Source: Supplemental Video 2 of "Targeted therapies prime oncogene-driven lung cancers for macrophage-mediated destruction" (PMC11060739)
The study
The authors co-culture human lung cancer cells carrying driver mutations with primary human macrophages, and test how targeted drugs and an antibody that blocks CD47 (a surface protein on cancer cells), alone or together, affect the cancer cells over days.

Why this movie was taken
It is one of four matching long-term co-culture movies (vehicle, gefitinib alone, anti-CD47 alone, both). This one is gefitinib alone, an inhibitor of the EGFR kinase; the methods give 1 µM as the usual dose. The cancer cells are PC9, a human lung cancer line with an activating EGFR mutation, and express GFP (green). The macrophages, grown from donor blood monocytes with M-CSF, are present but unlabeled. Single panel, GFP channel only, whole-well imaging on an Incucyte (printed field 2.86 x 2.87 mm), one image every 4 h; the printed clock runs from 0 to 8 d 8 h. Scale bar 1.0 mm.

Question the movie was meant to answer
How does the population of GFP-labeled cancer cells change over about 8 days with macrophages and gefitinib alone?

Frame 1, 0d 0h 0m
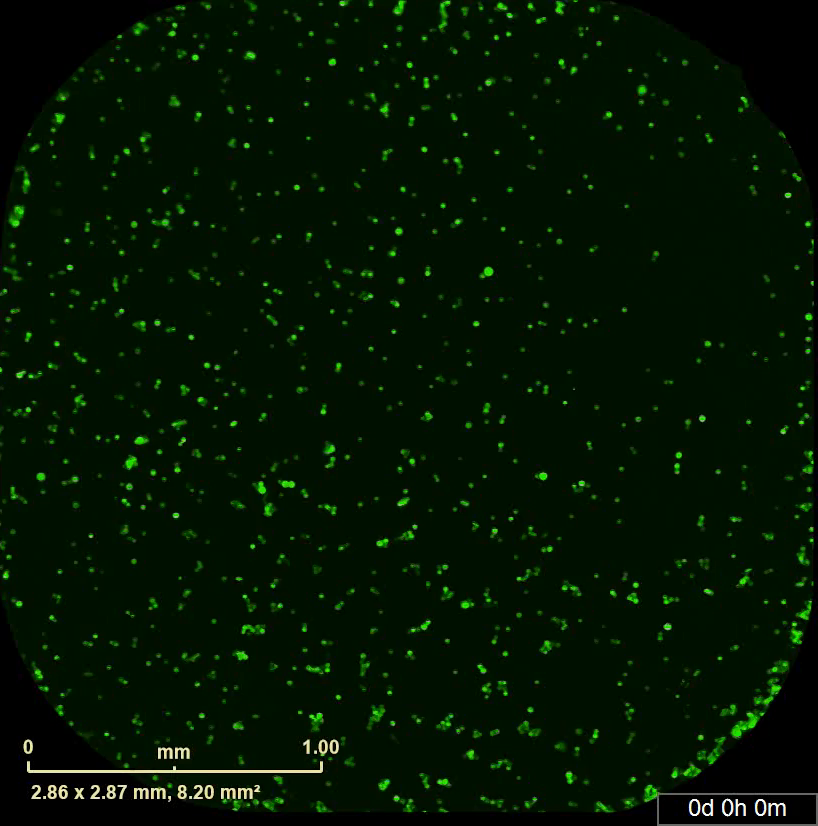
The PC9 cells in this well depend on a mutant EGFR that signals without needing much ligand and, as known from other work, drives growth and survival through the ERK and AKT pathways. Gefitinib occupies the kinase's ATP pocket. In PC9 cultures this typically causes G1 arrest and, as the pro-apoptotic protein BIM accumulates, death of many cells, while a drug-tolerant minority can persist. The unlabelled macrophages sharing the well could engulf cancer cells, but CD47 on the PC9 surface engages SIRPα on macrophages and restrains phagocytosis. No antibody blocks that brake here, so the movie asks how far EGFR inhibition alone, with macrophages present, can hold down the cancer population. GFP reports cancer-cell abundance; its loss could mean apoptosis, lysis or engulfment, which this channel cannot separate.

At the start, the PC9 cells are a sparse population of mostly compact, rounded single cells and small clumps, probably recently seeded and not yet fully spread. They have settled unevenly, crowding along the lower right well wall and thinning toward the upper right, and leave most of the floor free of cancer cells. Their GFP levels vary, probably reflecting differences in expression, cell thickness and focus. One frame cannot yet reveal a drug response.

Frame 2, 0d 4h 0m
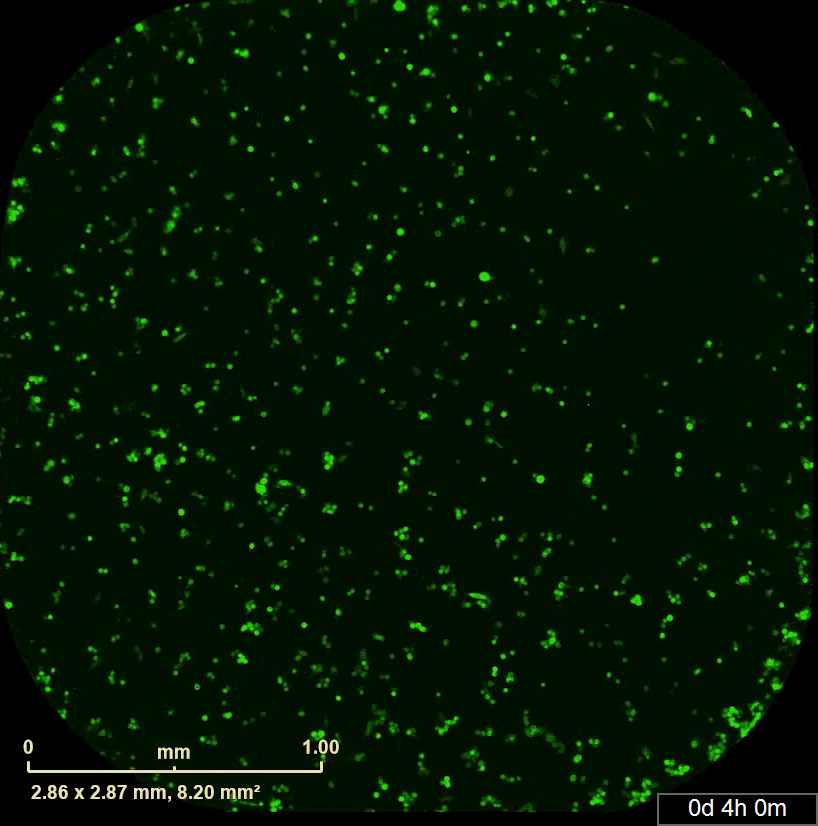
The PC9 cells are beginning to attach, with no clear change in the size of the population. Most remain compact and round, but a few have become elongated, including a bright spindle-shaped cell in the lower middle of the well and fainter ones in sparse areas. This probably marks early spreading, as integrin contacts let actin push the cell edge outward and thin the cell. Some of the faint spindles could instead be macrophages carrying GFP from cancer-cell debris, or autofluorescing, which this channel cannot exclude.

Many small groups have changed arrangement and now show distinct round cells side by side. Loosely held cells probably shifted or touched neighbours, so these clusters are not evidence of division.

In other work, gefitinib silences EGFR and lowers ERK signalling within hours or less, whereas BIM-driven death usually takes a day or more. A stable count at 4 h is therefore compatible with an already inhibited kinase.

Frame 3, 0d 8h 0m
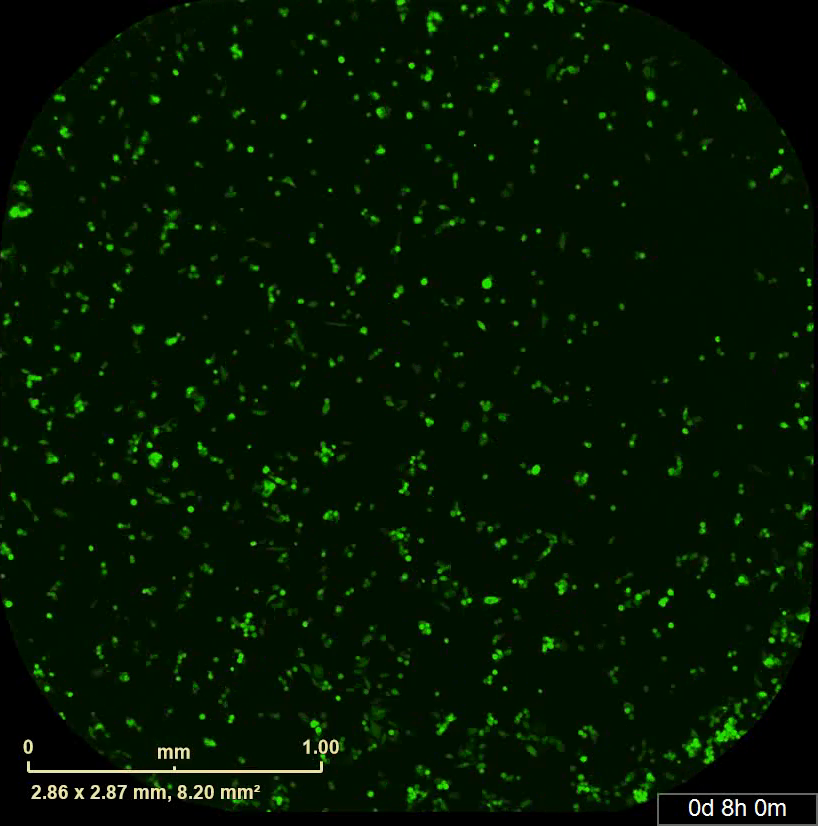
The PC9 cells are now attaching and spreading in larger numbers, while the population shows no clear net gain or loss. Between the remaining round cells there are more dim, flattened or angular ones, singly and in short chains, especially in the lower half of the well. A spread cell is thinner, so its GFP is distributed over more area; this dimming need not mean lost protein or dying cells. Such widespread change favours PC9 spreading over GFP-carrying macrophages as the source of most faint shapes, though some could still be macrophages.

Integrin signalling through FAK and Src can support this attachment even with EGFR inhibited, so spreading does not show that gefitinib has failed. The bright spindle in the lower middle has become a shorter, broader oval, so early shapes are still reversible. Along the lower right wall, cells have rearranged into dense clumps with looser, dimmer cells around them, probably through cell–cell adhesion and short-range movement. No drug-induced loss is evident yet.

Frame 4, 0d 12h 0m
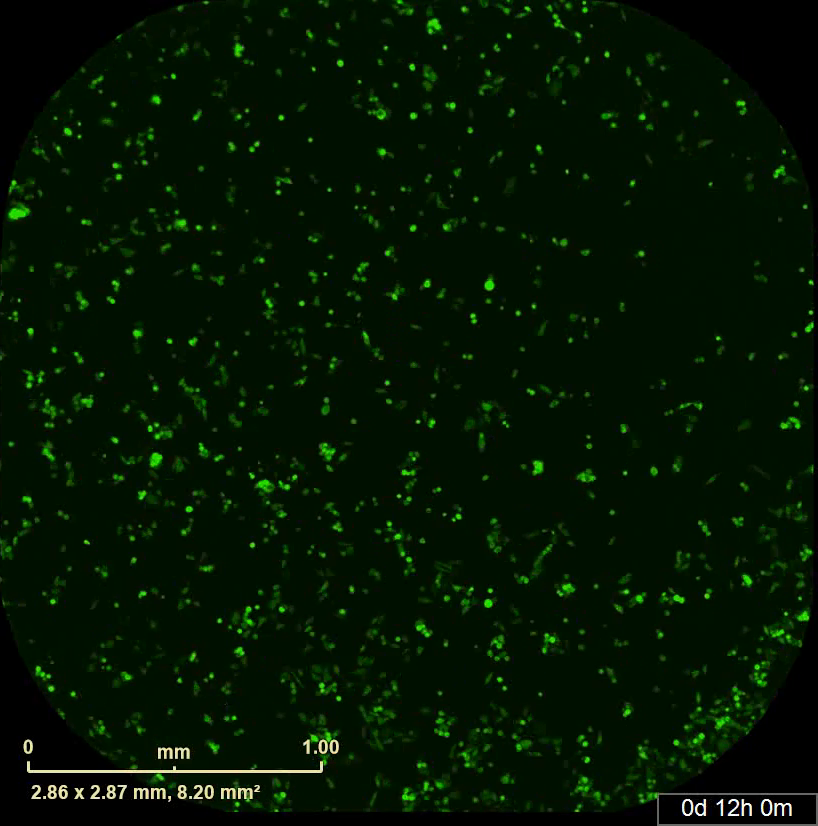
The PC9 cells are dispersing from their seeding clumps as they attach more firmly. About a sixth more separate cells can be resolved than 4 h ago, but total GFP signal has risen by only a few per cent, so most of the apparent gain is clumps coming apart rather than new cells. The tight clusters along the lower right wall have opened into a looser, broader band of separate round and angular cells, many dimmer and flatter than before. Growing traction on the floor is probably overcoming weak cell–cell contacts, so the larger occupied area there reflects spreading and short-range migration more than proliferation. Right of the lower middle, a short group has become a longer, narrow strand, probably cells aligned end to end, though one stretched cell is possible.

The bright cell followed from spindle to oval is now round. It may be preparing to divide, since cells already past G1 can still enter mitosis under gefitinib, or it may be detaching or dying; only its later fate can tell. Many other round cells persist, and without a death marker their viability is unknown. Twelve hours is still early for BIM-driven loss.

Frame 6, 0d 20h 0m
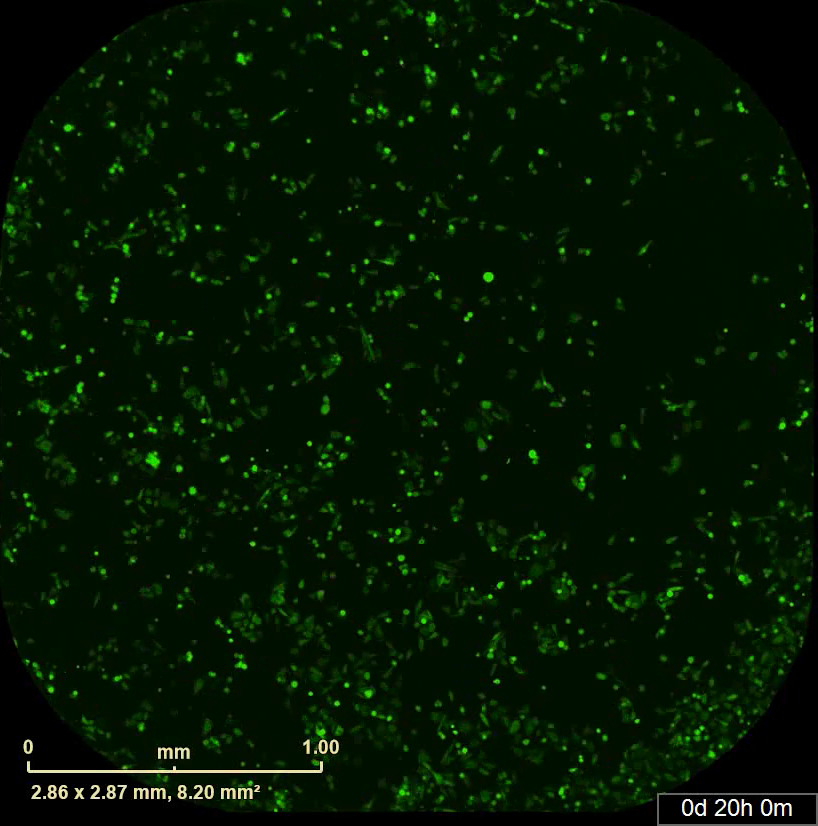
The PC9 cells are now mostly anchored, and their seeding clumps are flattening into loose, thin colonies, with still no clear drop in the population. The compact clump at the upper left wall opened within the first 4 h into a patch of separate cells, and the lower right band kept broadening and dimming. The strand right of the lower middle broke into individual cells, so it was a chain rather than one stretched cell. More separate cells can be made out, but dispersal alone could explain that; some divisions by cells past G1 when dosed are possible.

Scattered bright round cells remain, some sitting on or within flat groups. They could be poorly attached, mitotic or early apoptotic. The bright cell followed earlier can no longer be identified confidently, so its fate stays open. By now gefitinib has probably stopped many cells in G1, but arrested cells can stay attached and fluorescent, so arrest would not yet show as loss.

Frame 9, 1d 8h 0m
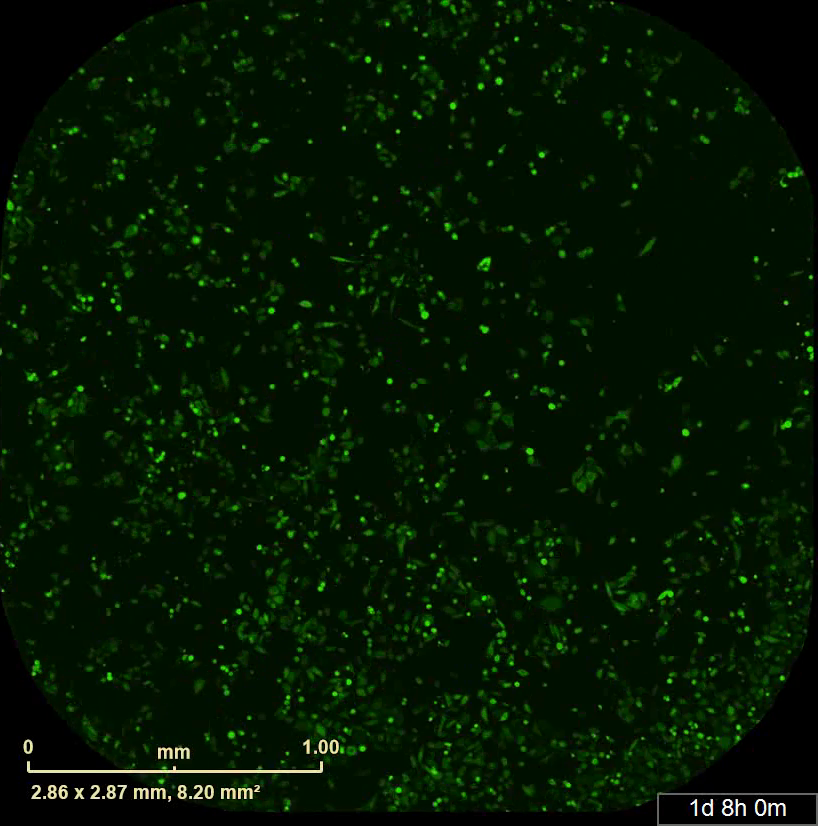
The PC9 population is still growing at 32 h as its last clumps come apart. About a quarter more separate cells can be resolved than at 20 h, nearly twice the number at the start, and total GFP signal is up by about a tenth. The compact cluster left of centre loosened into separate cells, and the lower half of the well now carries a more even scatter of small, dim cells. Dispersal explains part of the gain; divisions by cells that escaped or had not yet reached the G1 block probably explain much of the rest, though 4 h sampling catches none clearly. In the matching vehicle well both measures rose faster over the same hours, which fits partial restraint by gefitinib.

The large bright sphere above the centre became irregular within 4 h and is now an angular, attached body. It was therefore probably a late-attaching clump or large cell rather than a dying one, so roundness alone is a poor sign of death here.

Some tiny bright dots among the cells could be apoptotic fragments, but any death or engulfment so far is too limited to thin the population. BIM-driven killing may simply be slow, or arrest may dominate.

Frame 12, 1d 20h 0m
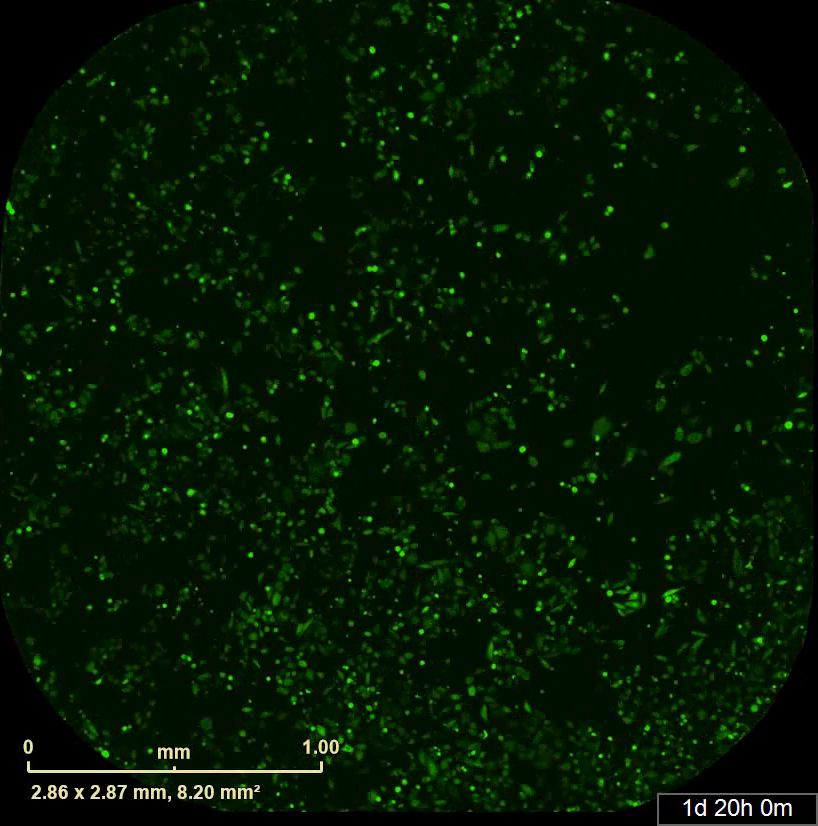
The PC9 population is still expanding at 44 h, but slowly. About 15% more separate cells can be resolved than 12 h earlier, a pace that would take two to three days to double the population, and the total is now a little over twice the starting number. The vehicle well has already passed three times its starting number, so gefitinib is slowing growth rather than stopping it. G1 arrest of most cells with some still cycling would fit; so would faster division partly cancelled by death. In other work, 48 h of 1 µM gefitinib clearly raises apoptosis in PC-9 cultures [PMC2043012], so any such death here is being outpaced. Small cells fill more of the lower half, while the upper right stays sparse.

Local turnover continues beneath the slow rise. The group of spread cells right of centre broke up over 12 h, leaving a few smaller, rounder cells. They probably migrated apart, though some may be losing adhesion before apoptosis. Several large, dim, flat bodies stayed put, perhaps arrested cells that keep enlarging, or macrophages carrying GFP.

The angular body above the centre was lost from view within 4 h; it may have detached, died or moved, so its dying is possible after all.

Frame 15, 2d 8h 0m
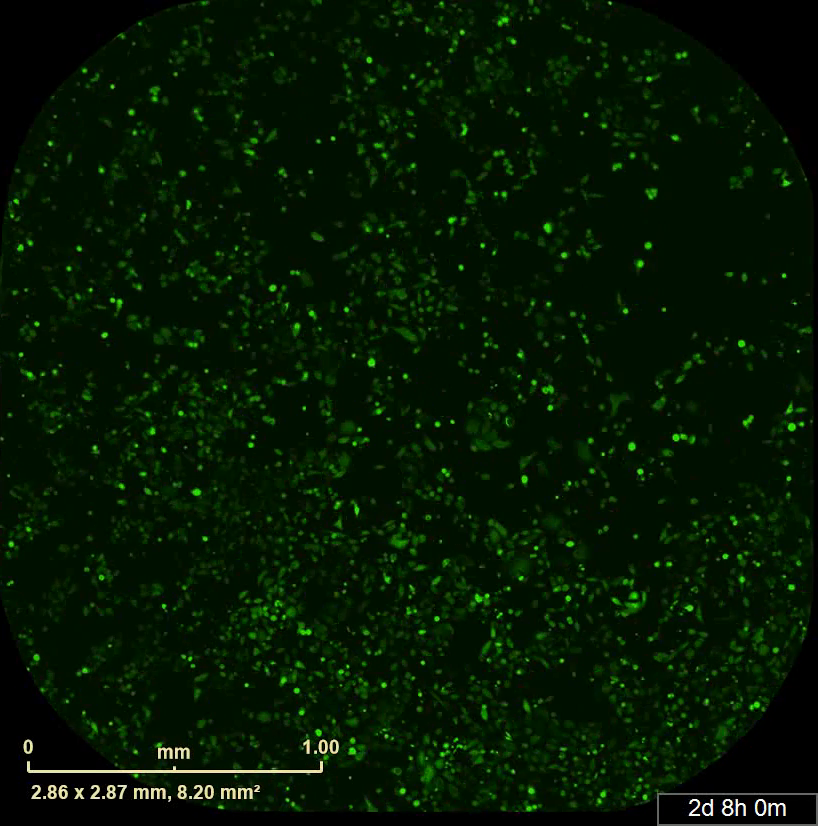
The PC9 population is still rising slowly at 56 h, by about a tenth in 12 h, so any killing by gefitinib is not outpacing survival and residual division. Small, dim, spread cells now form fuller patches above the centre and across the lower half, while the upper right stays sparse. The population is nearly two and a half times its starting number, whereas the vehicle well has reached at least three and a half times and is becoming crowded. That difference fits partial cytostasis.

In the sparse upper right, two flat cells lying side by side at 52 h have both become bright spheres within 4 h. Mitotic rounding would look like this, and so would detachment; their next shapes will tell.

Cells within one bright spindle group at the lower right drew together, and one became a bright, compact body by 52 h, while the smaller group beside it dispersed. This could be contraction, mitotic rounding or early apoptosis. Several large, dim bodies nearby persisted; their stability suits long-lived, flattened cells, though not specifically arrested PC9 or GFP-carrying macrophages. No wave of loss suggests extensive macrophage clearance, as expected if CD47 still restrains them.

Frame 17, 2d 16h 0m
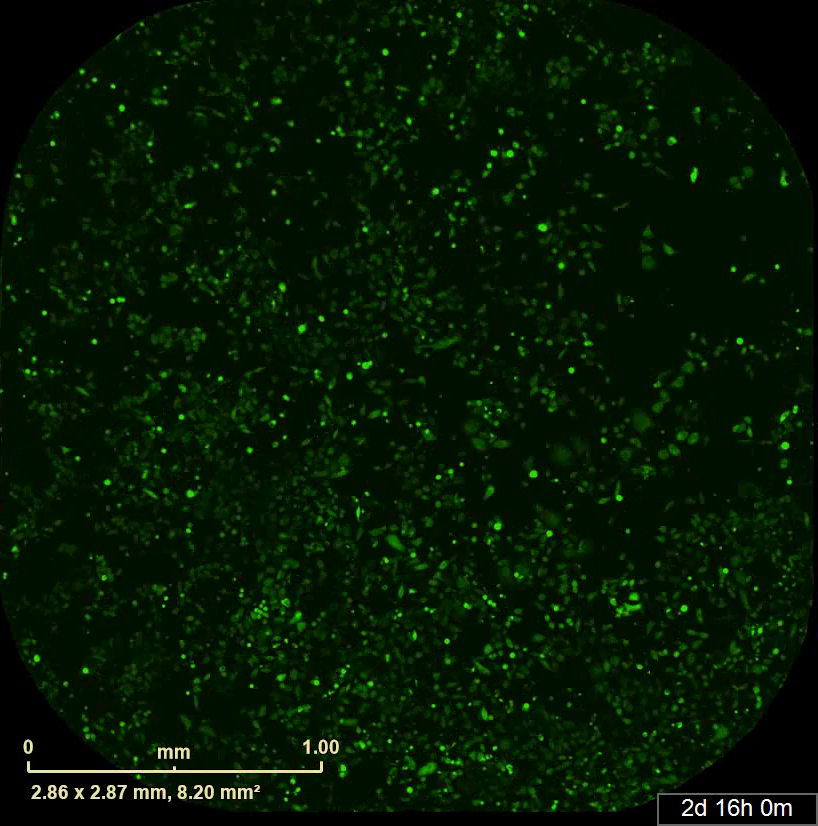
The PC9 population is still growing at 64 h, with almost a tenth more separate cells than 8 h before and no sign of clearance. Small, dim cells pack the lower half more continuously and narrow some of its gaps. This fits incomplete cytostasis, in which cells that tolerate gefitinib keep cycling slowly and exceed death.

Division is now close to being seen. In the sparse upper right, the two flat cells that had rounded into two spheres by 56 h gave way to four bodies at 60 h, some still round, and to four flat, angular cells at 64 h. Rounding, doubling and re-spreading in this order is what two mitoses would leave, with few neighbours near enough to supply the extra cells, though immigration between frames is not excluded. Some cells therefore probably complete the cycle more than two days into the movie.

Near the centre, a triangular cell drew out into a very thin spindle over 0.1 mm long at 60 h. By 64 h it could not be told with confidence from a teardrop-shaped cell about 0.1 mm away, so motility is likely but that path is uncertain.

Cells in the bright lower-right group separated into several compact bodies, while a patch left of the lower middle became a cluster of small beads. These could be rounded cells or apoptotic fragments, so local death may continue without large-scale macrophage clearance.

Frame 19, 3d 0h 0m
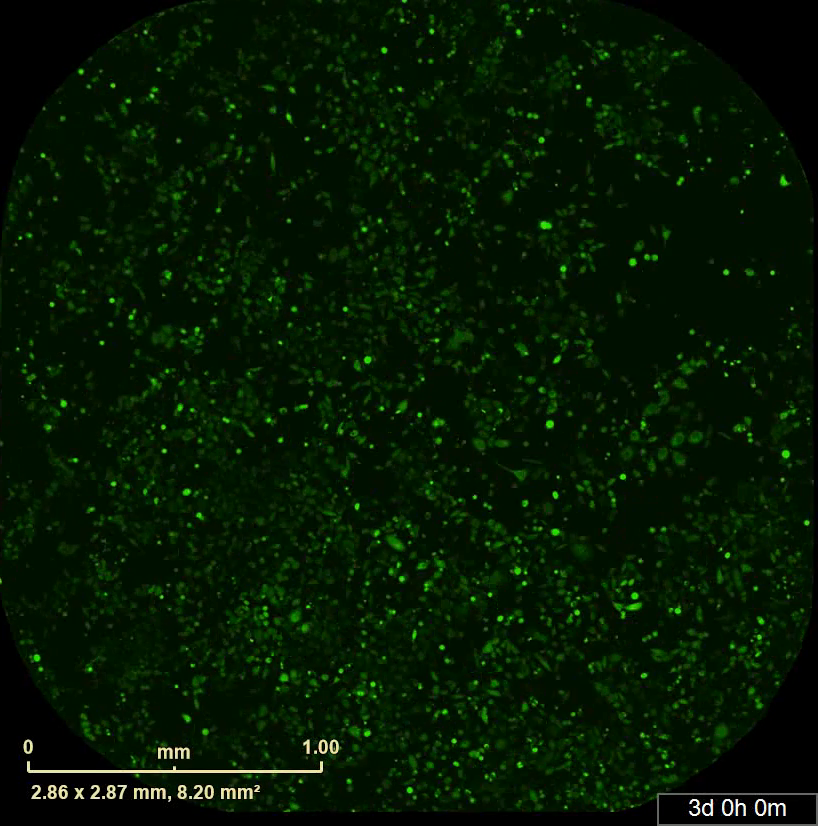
The PC9 population is close to its ceiling at 72 h, only about 5% above 64 h. The gain now comes from the centre and upper left, while the crowded lower middle and lower right wall have stopped gaining cells. Gefitinib is therefore restraining growth without net clearance, and local density, nutrients, local macrophage numbers or a later drug response could each decide where growth stops first.

In the sparse upper right, the four flat cells became five bodies by 68 h and six by 72 h: three spread or loosely rounded cells, one bright sphere and two small round cells touching or nearly so. The small pair could well be new daughters, which adds to the case that some cells still cycle, though early apoptosis or newly arrived cells could look the same. Near the centre, a spindle at 68 h and a triangular cell with a long, thin tail at 72 h occupy almost the same place, so they are probably one cell elongating as it moves; it could be a PC9 cell or a GFP-carrying macrophage.

The beaded cluster left of the lower middle loosened into separate cells, favouring rounded cells over apoptotic fragments there.

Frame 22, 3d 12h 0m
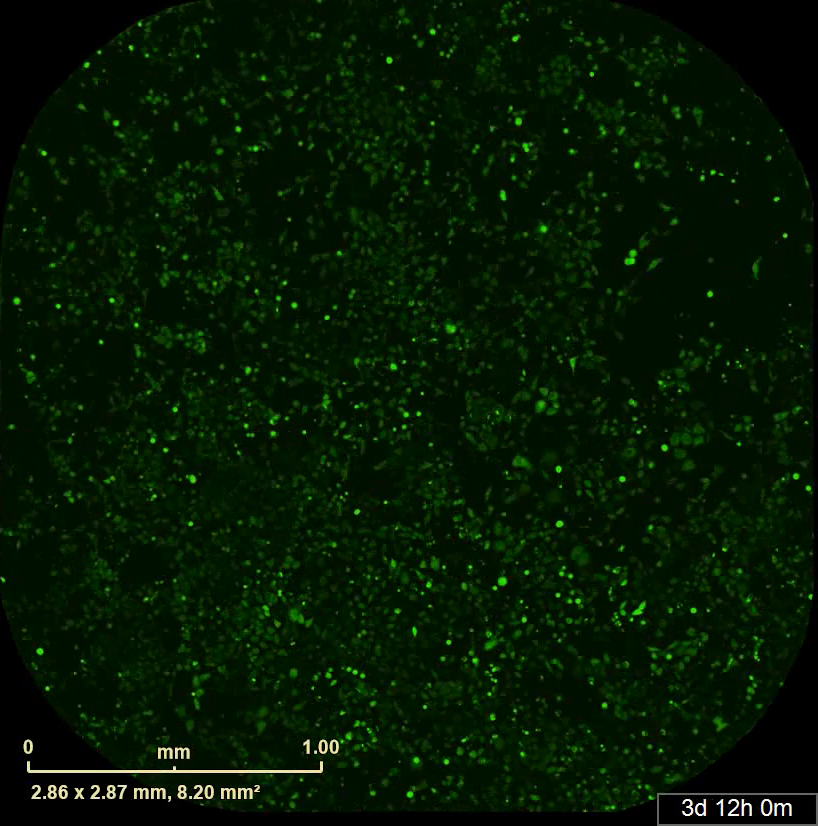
The PC9 population is levelling off at 84 h. The total is almost unchanged over 12 h, but the balance differs by place: cells are still accumulating above and through the centre and in the sparse upper right, while the lower half has stopped gaining and bright cells are becoming fewer. Residual division by gefitinib-tolerant cells is therefore probably now matched by loss where cells are densest. There is still no sign of large-scale macrophage clearance.

Cell shape remains dynamic. The bright lower-right group rounded into several bodies by 80 h, then included elongated cells again by 84 h, favouring viable rounding and re-spreading, possibly with division. One sphere within that group, however, stayed round for about a day and was gone by 76 h, too long for ordinary mitosis, so it was probably arrested or dying. Near the centre, the tailed cell apparently withdrew its tail within 4 h and became a broad, flat body that moved little afterward, as if it had paused migrating.

Death probably continues locally: a large bright oval cell in the lower middle gave way to a beaded cluster, then dim small cells or remnants, though division or rearrangement is possible. Nearby, another sphere stayed round for 12 h, suggesting a poorly attached, arrested or dying cell.

